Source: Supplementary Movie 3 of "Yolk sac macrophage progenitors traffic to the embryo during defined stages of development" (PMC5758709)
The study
The authors use intravital microscopy and genetic fate mapping in mouse embryos to study the early development of macrophages in the yolk sac, and to ask whether, when and by which route these cells and their progenitors reach the embryo.

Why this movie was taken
It is one of a set of recordings of the living yolk sac at different embryonic ages; this one is at E10.5. The embryos are Cx3cr1-GFP/+ knock-in (genotype taken from the main text), in which GFP (green) marks CX3CR1+ pre-macrophages and macrophages; other blood lineages are not labelled. Single panel, epifluorescence, one green channel, no separate vessel stain. The yolk sac tissue is autofluorescent, and the authors identified vessel borders from spontaneous contrast in the GFP channel. Embryos were kept in PBS at 37 °C, at this age mostly separated from the mother. The printed clock runs from 0 to 72 sec. Scale bar 100 µm.

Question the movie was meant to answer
Over about a minute, do GFP-labelled cells in the E10.5 yolk sac stay in place or move, and if any move, where and how?

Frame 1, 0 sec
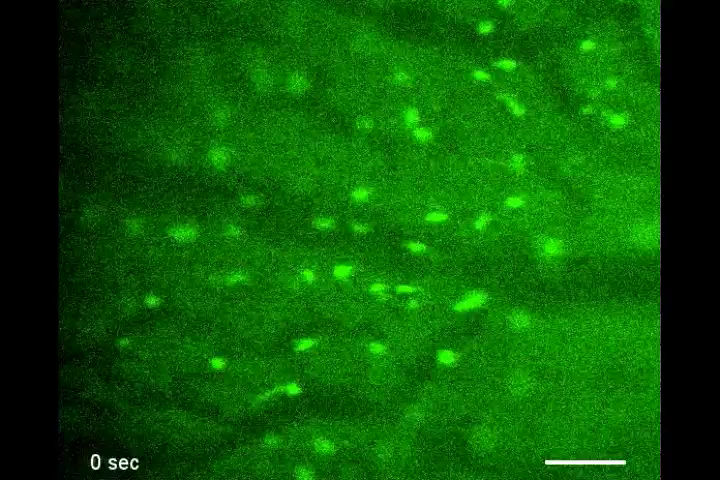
The E10.5 mouse yolk sac is both a blood-forming tissue and a vascular bed: endoderm overlies mesoderm carrying vessels that the beating heart perfuses through the vitelline circulation. From other work, erythro-myeloid progenitors arising here produce pre-macrophages that switch on Cx3cr1. Some mature into macrophages within the yolk sac wall, while others are thought to seed the embryo. Cx3cr1-GFP reports that commitment, but it does not tell a settled macrophage from a travelling precursor. Over the next minute, position should help: a cell carried by blood would cross the field in seconds, one crawling on or through the wall would shift only micrometres, and a resident cell would stay put.

At the start, the tissue is already well populated, with several dozen GFP-positive cells scattered singly or in small groups. Most are compact and rounded or oval, and a few are elongated; one in the lower part of the field extends a tail roughly 50 µm long, suggesting a spread or polarised macrophage, though movement during exposure could also stretch a cell. Fainter, blurred cells probably lie at other depths. Darker bands through the autofluorescent tissue may mark vessels, but their borders are too indistinct here to place individual cells inside or outside them. A single frame cannot show which cells are moving.

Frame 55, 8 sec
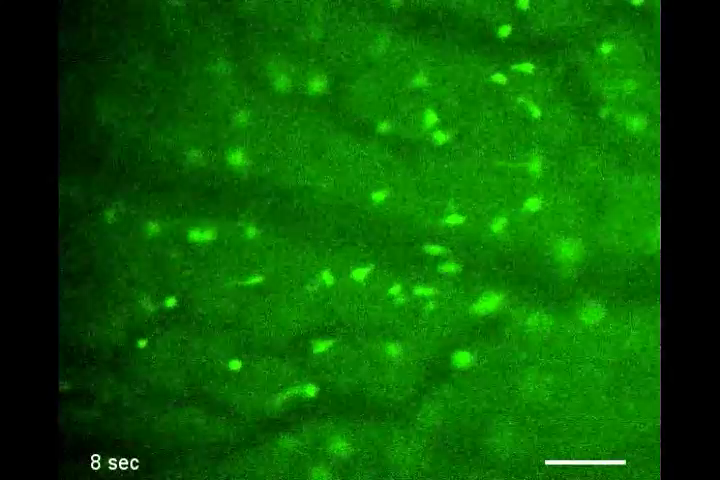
Two GFP-positive populations now separate: most cells hold their places in the yolk sac wall, while a few travel along the broad dark band crossing mid-field, probably a perfused vessel. Three cells in the band at the start move along it together at roughly 230 µm per second and leave within about two seconds, so blood flow carries them. Three more follow from about 1.5 sec, and another enters at 6 sec. All go the same way, at first roughly 105–180 µm per second.

They do not share one speed. Two cells running mid-band, at about 170–180 µm per second, catch and pass one that entered earlier along the band's edge at about 105, briefly forming a close pair near 5 sec. The edge cell then slows to about 40 µm per second beyond a large stationary wall cell. Faster flow at the centre of a lumen than near its wall would explain this.

The remaining cells keep their spacing even as the tissue jolts together along the band about once a second, by up to roughly 20 µm, so that shift is not migration. Its rhythm suggests heartbeat. The tailed cell and another with a fine process keep their extensions, arguing against exposure blur and for spread macrophages.

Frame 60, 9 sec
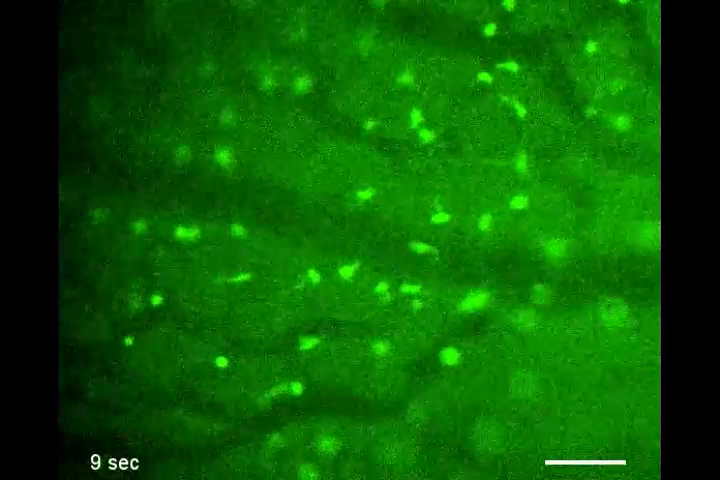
Blood flow keeps carrying labelled cells along the dark band in one shared direction, at different paces. Of two neighbouring cells in the band, one leaves within a second. A rounder, dimmer cell then appears downstream beside a large, bright, stationary cell and moves on past it. It is probably the same cell, because it holds the roughly 165 µm per second it had since entering, and it covers about 130 µm relative to the tissue. Farther along, the blurred round cell that had slowed advances about 40 µm the same way. Its slower pace probably reflects a position nearer the vessel wall, or a different depth. Both travel against the small shared tissue shift, so that shift cannot explain them.

The departed cell's neighbour keeps its place, now with a short curved process visible. It probably adheres to the vessel wall or lies in tissue over or under the lumen, so being in the band does not by itself mean circulating. The other spread and rounded cells keep their spacing, with no detectable crawling.

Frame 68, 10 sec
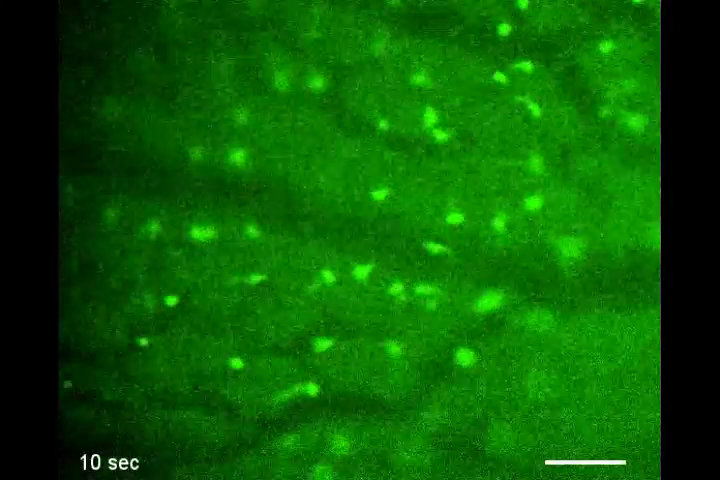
Blood flow carries away the two dim, round cells singled out in the last note. The faster one, which had passed the large bright cell, is still faintly visible near the band's downstream edge about 0.7 sec later, at its previous pace, and then leaves view. The slower blurred one also reaches the edge of the field. An equally faint neighbour beside them keeps its place, so transport rather than loss of focus removes them. By the end of the interval no labelled cell is evident in motion along the band, so passing cells arrive intermittently.

The whole yolk sac wall also jolts: every labelled cell smears briefly along the same diagonal, displaced by about 25 µm, the largest jolt so far. At the end the tissue lies about 17 µm along the band's direction, within the range of the excursions the wall has been making about once a second, so this is probably another passing excursion rather than a new resting place. The repeated jolts fit heartbeat; the single large diagonal one could equally be embryo movement or the preparation shifting. Neither is migration.

The cells keep their spacing, the tailed cell keeps its tail, and the large bright cell and the cell with the curved process stay put. That process looks shorter, but changing sharpness could account for it, so retraction is not established.

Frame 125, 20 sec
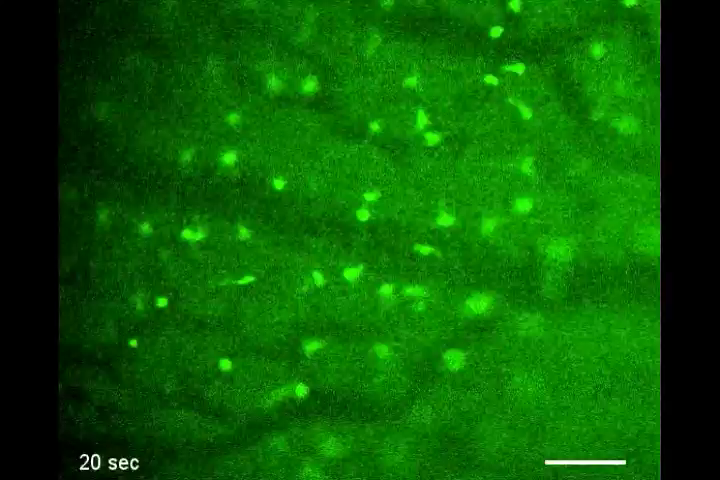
Blood flow delivers labelled cells to the band in bursts. For about five seconds no new passing cell is evident in it. Then two cells enter near 16 sec and a third near 17 sec. One runs mid-band at roughly 165 µm per second and is seen as a streak well ahead by 18 sec. The other two follow the band's edge. The later one catches the earlier at 18–19 sec, and they touch or overlap beside the wall. When they separate, one leaves at over 100 µm per second while the other nearly stalls, at roughly 45 µm per second. By 20 sec these two sharp, round cells sit in the band about 110 µm apart. Which of the two stalled cannot be told from the overlap.

Cells at the vessel's edge thus lag those in mid-stream, as expected where flow drags along a wall; brief adhesion or collision could add to the stall. Clustering of arrivals could reflect uneven release of cells upstream.

The passing cells are round and lack processes, as expected for suspended pre-macrophages, but GFP alone cannot establish their maturity. Cells in the wall keep their spacing through a shared drift of about 10 µm, including an elongated one in or over the band. The tailed cell's extension looks fainter, probably from focus.

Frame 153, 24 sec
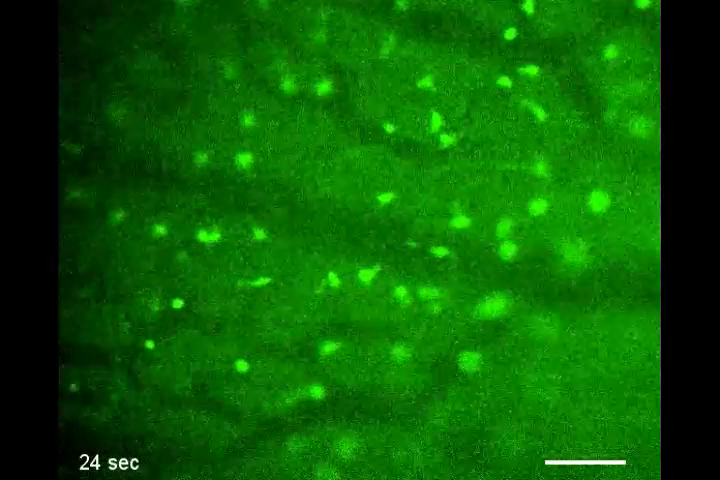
Blood flow now sends the two round cells seen at 20 sec toward a side branch. The trailing cell covers roughly 280 µm in a little over 4 seconds relative to the tissue, averaging about 65 µm per second along the band's edge. By 24 sec it has reached a dim wall cell that the leading cell passed about three seconds earlier. The two do not change speed together. The leader slows from over 100 µm per second before 21 sec to about 45 as it curves away, while the trailing cell gradually speeds up. That favours local conditions, such as a turn into a slower vessel and distance from the wall, over a shared change in the pulse.

The leading cell can be followed without a break. It looks enlarged and blurred where the band meets the branch, probably from a change of depth or overlap with a blurred wall cell. It then turns nearly at right angles out of the band and by 24 sec has slowed to about 15–20 µm per second. A narrower dark channel leaves the band there, so this is probably a branch vessel with sluggish flow.

The wall cells keep their spacing through a shared shift of about 18 µm. One keeps a thin process about 45 µm long, as expected of a spread macrophage, with no detectable crawling.

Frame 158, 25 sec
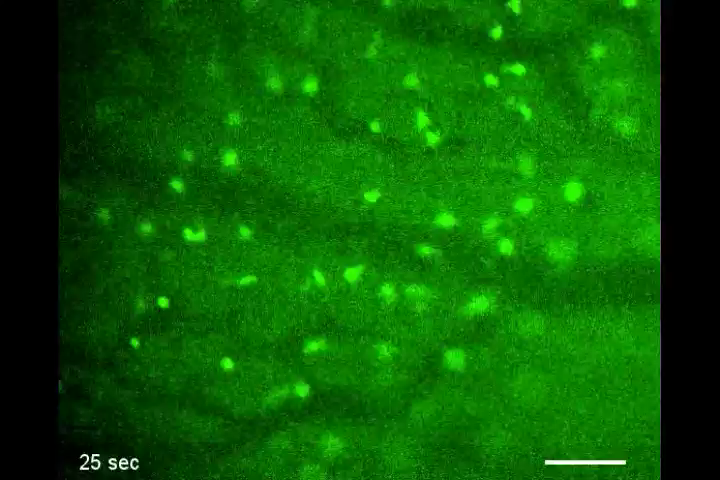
Blood flow is bringing in another labelled cell while the pair followed earlier nearly stalls, so cells in this vascular bed do not all move at one pace. A compact round cell appears near the band's upstream end, where none was evident at 24 sec, and then advances about 50 µm relative to the tissue, along the same path as the earlier arrivals.

The trailing cell beside the dim wall cell gains only about 15 µm, well below its earlier average. It could be nearing a wall, or entering a slower stream or branch. The probable leading cell, now large and round, shifts about 18 µm sideways and partly backward relative to its neighbours. Because the trailing cell still advances, a curved branch or local eddy seems likelier than field-wide flow reversal. Both cells are still too fast for crawling.

The wall cells share a shift of about 17 µm and keep their spacing. The long process is fainter, probably from focus or blur rather than retraction.

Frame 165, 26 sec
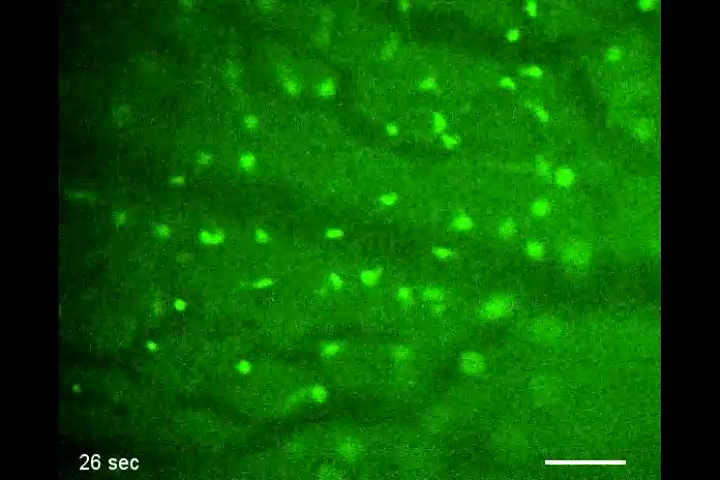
Blood flow is delivering another burst of labelled cells to the band, much faster than the slow pair still in view. The compact cell that entered at 25 sec travels about 180 µm downstream relative to the tissue in about a second, passing stationary wall cells. Its pace, around 160 µm per second, matches earlier mid-band travellers, so cells in the centre of this vessel move at a similar rate from burst to burst. A different round cell follows on the same path and now sits almost where the first began.

Meanwhile the earlier trailing cell gains only about 15 µm, and the large round cell drifts about 35–40 µm backward and sideways toward the dim wall cell. Because fast and slow cells coexist, a field-wide pause between heartbeats cannot explain this near-stall. The large cell bends smoothly onward from the channel it entered, which strengthens the case for a curved side branch with slow flow, though a local eddy is not excluded. Transient wall contact could also slow the trailing cell.

The wall cells keep their spacing through a shared shift of about 21 µm, with no detectable crawling.

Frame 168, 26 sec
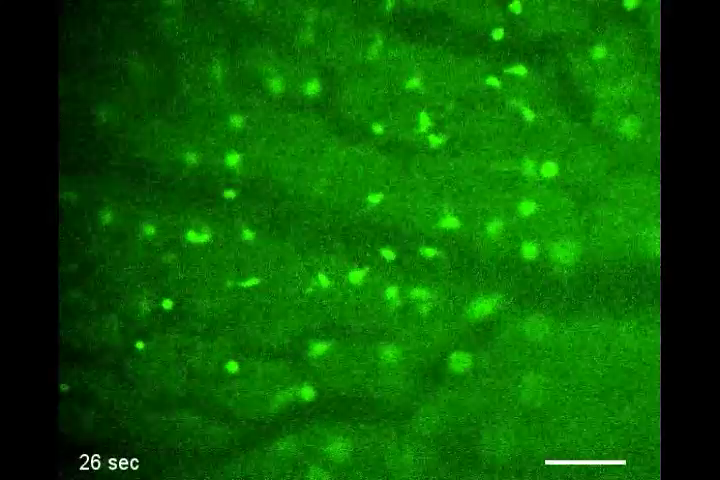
Blood flow carries the two cells of the latest burst downstream together. Relative to the wall, each advances about 80–90 µm in roughly 0.4 second, a brief pace near 200 µm per second and above their average of about 160. They stay about 210 µm apart. Such matched travel fits passive transport in one stream, and the matched surge suggests a pulse of flow, though recoil of the wall probably exaggerates it. The leader now lies close to a stationary elongated wall cell in or over the band.

The two slow cells barely advance in the same interval. The one beside the dim wall cell gains only about 10 µm, and the large round cell shifts about as far sideways. That again favours local slowing, at a branch, in an eddy or by brief wall contact, over a pause in the whole circulation, though focus and uneven tissue movement add uncertainty to steps this small.

Most other wall cells share a shift of about 17 µm and keep their spacing.

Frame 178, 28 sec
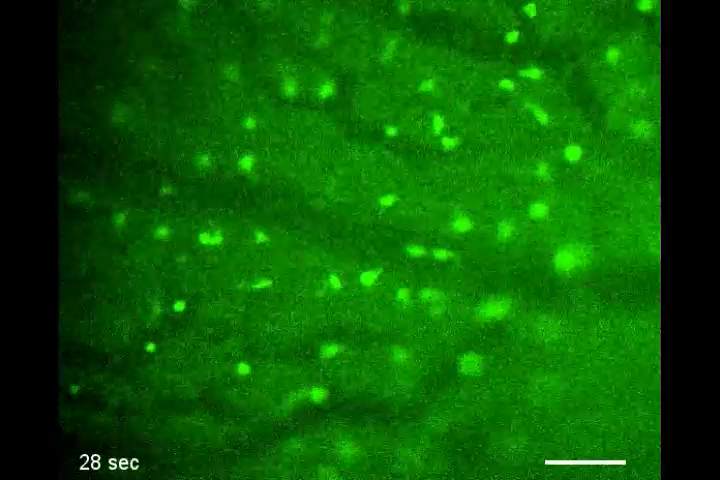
Blood flow carries the latest two band cells along together, then the leader passes out of view. The follower covers roughly 225 µm relative to the wall, well over 100 µm per second, and reaches the stationary elongated wall cell that the leader passed earlier. The leader grows dim and blurred as it moves on, then can no longer be identified, probably because it leaves the focal plane. Its path runs to the other side of the dim wall cell from the slow trailing cell, so the streams probably diverge there. A faint cell advancing at the upstream end is probably the next arrival.

The two slow cells each move about 30 µm. The trailing cell now overlaps the dim wall cell, perhaps at another depth. The large round cell turns away from its dim neighbour and heads partly downstream, so its earlier backward drift was temporary, fitting an eddy or curved branch.

Other wall cells share a shift of about 18 µm and show no detectable crawling.

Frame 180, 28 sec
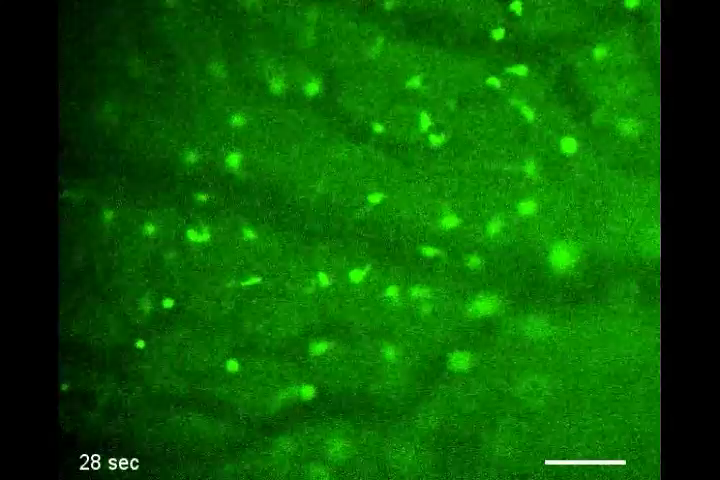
Blood flow carries the follower past the stationary elongated wall cell and on along the band. Relative to the wall it advances about 85–90 µm in roughly 0.4 second, so it still travels near 200 µm per second at this moment. The elongated cell neither follows nor shifts from its neighbours, so it is either firmly attached or lies outside that stream. The follower dims and softens where the leader faded, supporting the idea that the vessel there leaves the focal plane.

The faint upstream arrival now shows clear transport, gaining about 60 µm in the same direction, roughly 150 µm per second. It is somewhat slower than the follower, which could reflect a different position across the lumen or a wider segment.

The slow pair still lags: the large round cell drifts about 10 µm away from its dim neighbour, and the cell overlapping the other dim wall cell barely moves, consistent with sluggish local flow or wall contact. The wall cells share a shift of about 15 µm, with no detectable crawling.

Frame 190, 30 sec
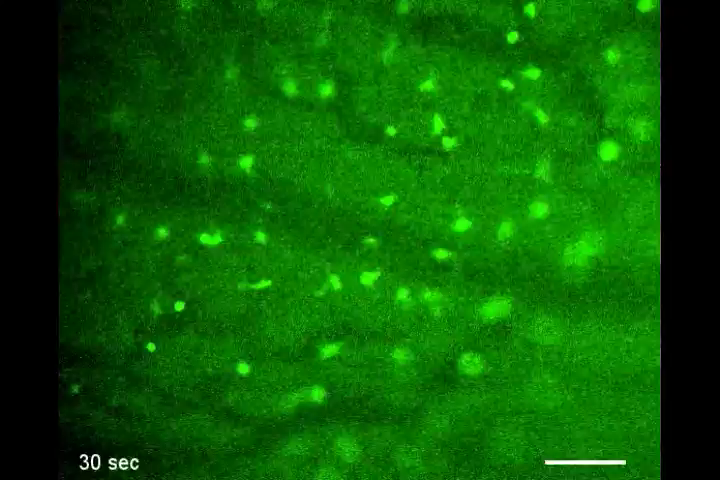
Blood flow still splits the labelled cells into fast and slow travellers. The faint upstream arrival keeps to its predecessors' path, covering about 200 µm relative to the wall at about 125 µm per second. The follower advances about 50 µm in the first 0.4 second and is faintly traceable for a similar distance more before it is lost beyond where the leader faded, supporting a vessel that leaves focus there. A dim spot behind the arrival may be another cell in the stream.

The large round cell speeds up from its near-stall, moving about 35 µm downstream and away from its dim neighbour around a tight bend, so it is probably escaping the slow zone. The other slow cell leaves the blurred wall cell it had overlapped and shifts about 25–40 µm out of the band, into the same side channel the large cell took earlier. That fits passage over the wall cell into a branch rather than stable attachment.

The wall cells share a shift of about 17 µm and show no detectable crawling.

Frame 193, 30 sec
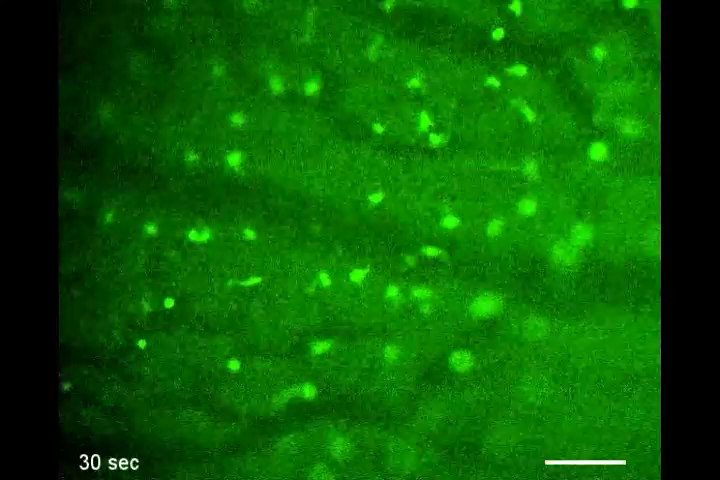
Blood flow carries the earlier upstream arrival on downstream. Relative to the wall it advances roughly 70 µm before the clock changes, and it now reaches the stationary elongated wall cell as a dimmer round cell. The faint spot upstream probably travels a similar distance the same way, staying about 130 µm behind. That matched travel strengthens the case for a next arrival suspended in the same stream.

The two slow cells now differ. The one that overlapped the dim wall cell slides about 10 µm farther sideways, so the two appear as separate lobes. This supports passage over the wall cell or release from brief contact. The large round cell barely moves relative to its dim neighbour, so my suggestion that it was escaping the slow zone looks premature; slow local flow or wall contact could hold it.

The elongated wall cell shows a faint curved extension at its downstream end, either a process coming into focus or a passing cell. Other wall cells share a shift of about 16 µm, with no detectable crawling.

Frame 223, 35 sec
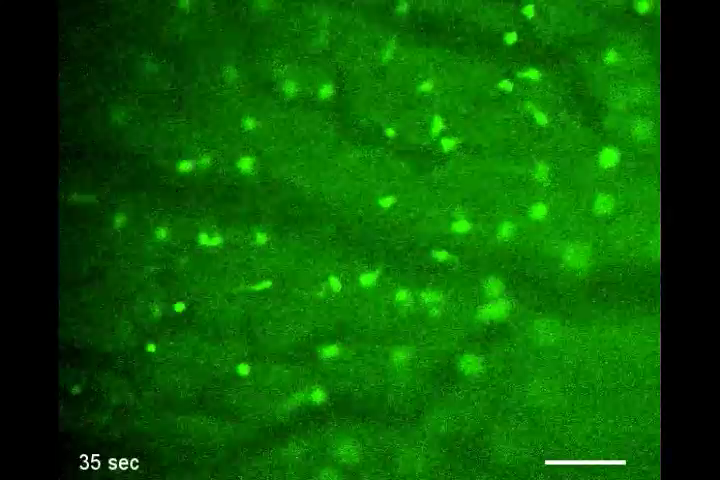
Blood flow carries one bright, round cell down the whole band, giving the cleaner track that earlier arrivals lacked. It enters near 31 sec, before the previous arrival has left, and between 32 and 35 sec it covers roughly 400 µm relative to the wall, averaging about 130 µm per second. It slows from about 170 to 90 µm per second as it passes the elongated wall cell. It softens beyond there, as its predecessors did, so the vessel probably widens, branches or deepens. One more arrival enters upstream: a round cell advancing about 80 µm in its last second along the band's edge.

The two slow cells now come to rest in the side channel. The one that overlapped the dim wall cell slides about 45 µm farther, near 9 µm per second, still far too fast for crawling, and nearly stops by 35 sec. The large round cell has held its place since about 31 sec, close ahead of it. Both reached this spot from the band along the same curve, making wall contact, trapping at a narrowing or very stagnant flow likelier than an eddy.

The elongated cell's extension recurs in place, favouring a process over a passing cell. Other wall cells share a 15 µm shift, with no detectable crawling.

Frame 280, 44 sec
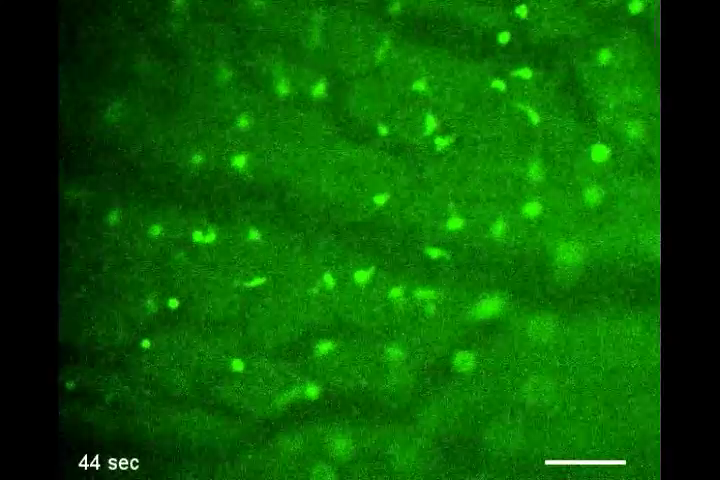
Blood flow clears the last burst, then delivers no obvious new labelled cell for several seconds. The round upstream arrival covers roughly 300 µm in three seconds, at about 110 µm per second, meets the elongated wall cell around 38 sec, and dims farther on until it is lost near the end of the field at about 41 sec. The softened cell already past that point, the previous arrival, advances about 160 µm in three and a half seconds, slowing to about 40 µm per second as it fades. Slowing in the same downstream stretch favours vessel geometry, such as widening or branching.

From 41 to 44 sec no passing cell is evident in the band. Flow need not have stopped: plasma and other blood cells are unlabelled, so a patchy supply of GFP-positive cells would look the same, and the wall keeps jolting about once a second.

Both cells in the side channel stay close to where they stopped, the large one and the dimmer one behind it, for nine seconds. That favours arrest or near-stagnant flow over an eddy. Other wall cells share a shift of about 9 µm, with no detectable crawling.

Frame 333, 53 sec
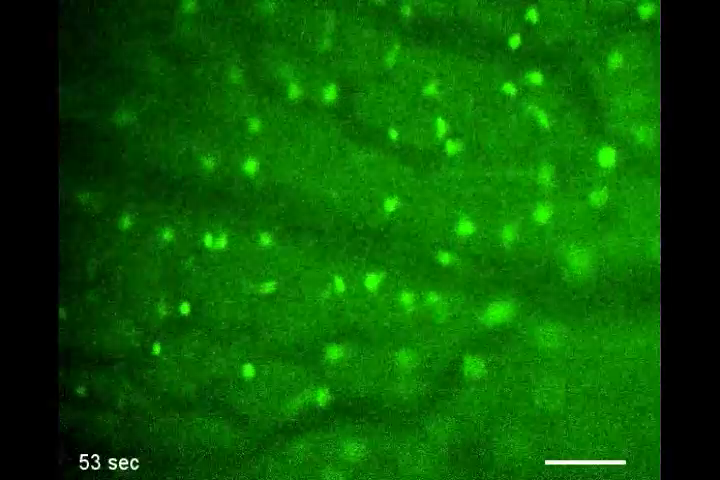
The lull in labelled traffic continues. No travelling GFP-positive cell is evident along the band between 44 and 53 sec, so about 12 seconds have passed since the last one left view. At the earlier 90–170 µm per second, a bright cell would stay in view for several seconds, so a missed burst is unlikely, though a dim cell could escape notice. The wall still jolts to and fro by roughly 10 µm about every 1.1 seconds for most of the interval, weaker near 50–52 sec. That rhythm probably comes from the heart, and it makes a complete stop of the circulation less likely than a patchy upstream supply; weaker flow is not excluded.

The wall cells largely keep their spacing. The two cells lodged in the side channel, the large round one and its dimmer neighbour, lag the others by roughly 5–7 µm together. Wall cells on both sides of them hardly share this movement, so tissue deformation alone does not explain it; they probably slip slowly inside the channel, though active movement cannot be excluded. At the end, the tailed cell and the elongated band cell look shorter, but most cells smear along the same axis at that moment, so neither has demonstrably retracted.

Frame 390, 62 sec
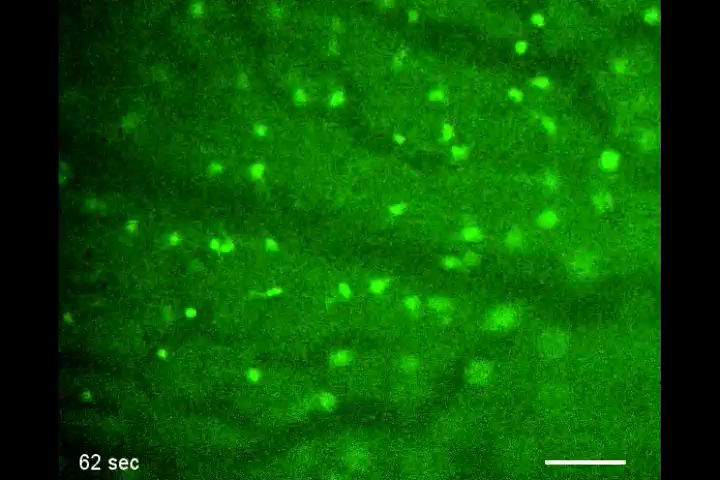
Blood flow resumes carrying labelled cells along the band, ending a lull of roughly 12 seconds. Three compact cells arrive one after another, about two to three seconds apart: the first is plain at 54 sec, the second at 57 and the third at 59. Each follows the earlier path at roughly 115–125 µm per second. Cells in the same central part of the lumen ran at about 165–180 before 27 sec, so flow has probably slowed by about a third. Yet it is far from stopped, which still favours an intermittent supply of GFP-positive cells as the main reason for the lull; a temporary stop is not excluded.

The cells advance most in the image after each wall jolt and least in the one after that, a pattern repeated about every 1.2 seconds. Recoil of the wall accounts for part of it, but some remains without correcting for tissue movement, so flow is probably pulsatile and driven by the same beat.

The first cell overlaps the elongated wall cell at 57 sec, briefly making it look larger, and the third now lies beside it. The first two soften farther along, again suggesting a vessel leaving focus. The elongated cell regains its process by 54 sec, confirming that its apparent shortening was blur. Wall cells share a shift of about 10 µm, smaller on one side of the field, without detectable crawling.

